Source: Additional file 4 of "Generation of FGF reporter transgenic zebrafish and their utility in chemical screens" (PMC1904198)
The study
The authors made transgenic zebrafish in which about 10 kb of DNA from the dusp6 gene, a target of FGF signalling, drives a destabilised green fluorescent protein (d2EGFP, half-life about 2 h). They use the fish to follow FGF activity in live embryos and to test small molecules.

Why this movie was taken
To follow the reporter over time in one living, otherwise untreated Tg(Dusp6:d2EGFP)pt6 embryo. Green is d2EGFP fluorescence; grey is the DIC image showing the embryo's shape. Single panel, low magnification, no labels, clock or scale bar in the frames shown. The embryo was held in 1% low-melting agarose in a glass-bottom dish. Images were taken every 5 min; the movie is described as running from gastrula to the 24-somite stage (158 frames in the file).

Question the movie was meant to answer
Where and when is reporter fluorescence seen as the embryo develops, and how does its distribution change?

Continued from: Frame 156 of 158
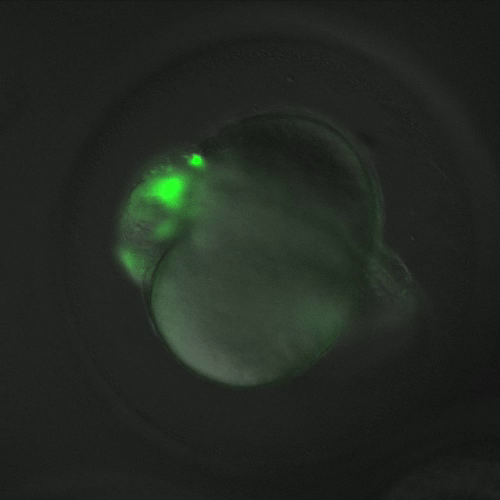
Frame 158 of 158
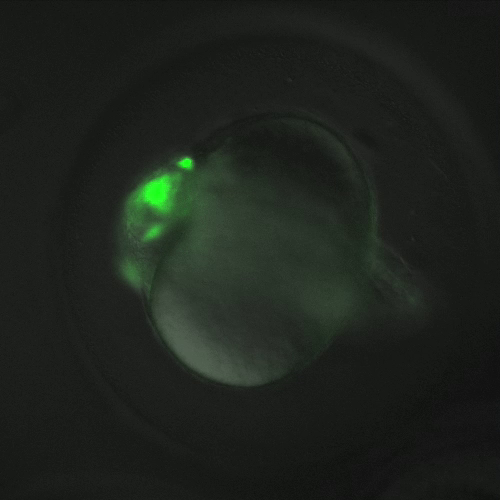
The embryo ends the movie still rolling slowly, with its head FGF responses in place and no sign of a new one. The dorsal spot, midbrain-hindbrain domain, patch below the midbrain and anterior patch advance together around the yolk, keeping nearly the same spacing. In the first 5 min the patch below the midbrain sharpens into a bright, slanted bar while the anterior patch dims and blurs. That is too fast for d2EGFP synthesis or decay, so a tilt probably moves one into focus and the other out. The bar's shape fits a pharyngeal pouch or arch, but ventral midbrain remains possible. The tail side lengthens into view with only faint reporter, and its tip stays blurred.

Across the movie, reporter passes from the gastrula margin to Kupffer's vesicle and tailbud, and to a lasting midbrain-hindbrain domain joined by anterior head domains. Persistence over several half-lives supports continuing FGF-dependent synthesis there; rolling limits finer comparisons of intensity.

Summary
Secreted FGFs activate receptors and, through Ras and ERK, dusp6, whose product restrains ERK. Here dusp6 DNA drives d2EGFP, so fluorescence reports that response with a delay and roughly two hours of memory. At the start, during epiboly, reporter is weak and marginal. By about 1.5 h a local patch appears at the dorsal margin, probably the dorsal forerunner cells. It stays with the closing margin, which seals at about 2.4 h, and then brightens up to about 3.2 h. By 4.9 h the patch has become a ring, probably Kupffer's vesicle, in the tailbud, while a broad domain marks the opposite, head end. The trunk then segments and elongates. From about 7.5 h reporter rises around the eye. Between about 9.3 and 9.9 h the vesicle collapses into a cluster as the tail lifts, and from about 10.6-11 h specks of reporter appear beside it, probably cells leaving. From about 10.6 h the embryo rolls repeatedly, exposing separate head domains that persist to the end at 13.1 h. Times assume 5 min per frame; the embryo goes from about half epiboly to closure faster than standard staging allows, so they are nominal.

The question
The movie answers this largely. Reporter begins at the gastrula margin (frame 1), and a compact patch follows at its dorsal edge (frames 19-39). The patch becomes the probable Kupffer's vesicle, and the prospective midbrain-hindbrain region is marked by frames 40-60, with signal around the eye from the second half of frames 80-100. By frame 120 the tail cluster and head are reporter-positive while the somites look weak. A fluorescent band on the yolk also rises (frames 100-120), but its tissue is unknown. Late frames resolve a midbrain-hindbrain domain, a dorsal spot, an anterior patch and a patch below the midbrain (frames 147-158). The broad shift from margin to tail and head domains is clear. Onset times, late intensities and several tissue identities are not, because rolling, focus and a saturated display change the view.

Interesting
1. The dorsal-margin patch can be followed into the Kupffer's vesicle ring, its collapse and the first specks beside the collapsed cluster (frames 19-145). FGF response may continue in these cells after the lumen closes, or older d2EGFP may be packed together. I am confident of the vesicle and fairly confident that the patch is its source; that the specks are departing cells is probable. Adding a photoconvertible label to the patch, or an FGF receptor inhibitor after collapse, would test these.

2. Two small, very bright spots appear beside the midbrain-hindbrain domain: one on its yolk side that blurs away as the head rolls (frames 129-145), and one at its dorsal rear edge that travels with the head (frames 147-158). They could be left and right partners, such as trigeminal or otic placodes, or unrelated parts of the hindbrain. Both exist; their identity and relation are unknown. Confocal imaging from both sides with pax2a, neurod and krox20 markers would place them.

3. Reporter around the eye rises gradually before the largest turns (frames 80-120), and the midbrain-hindbrain patch about doubles over the next hour of slow turning (frames 129-141) while the tail cluster does not. Both suggest new FGF-dependent synthesis. I am moderately sure, since focus contributes. Light-sheet imaging of immobilised embryos, dusp6 in situ hybridisation and timed receptor inhibition would separate synthesis from view.

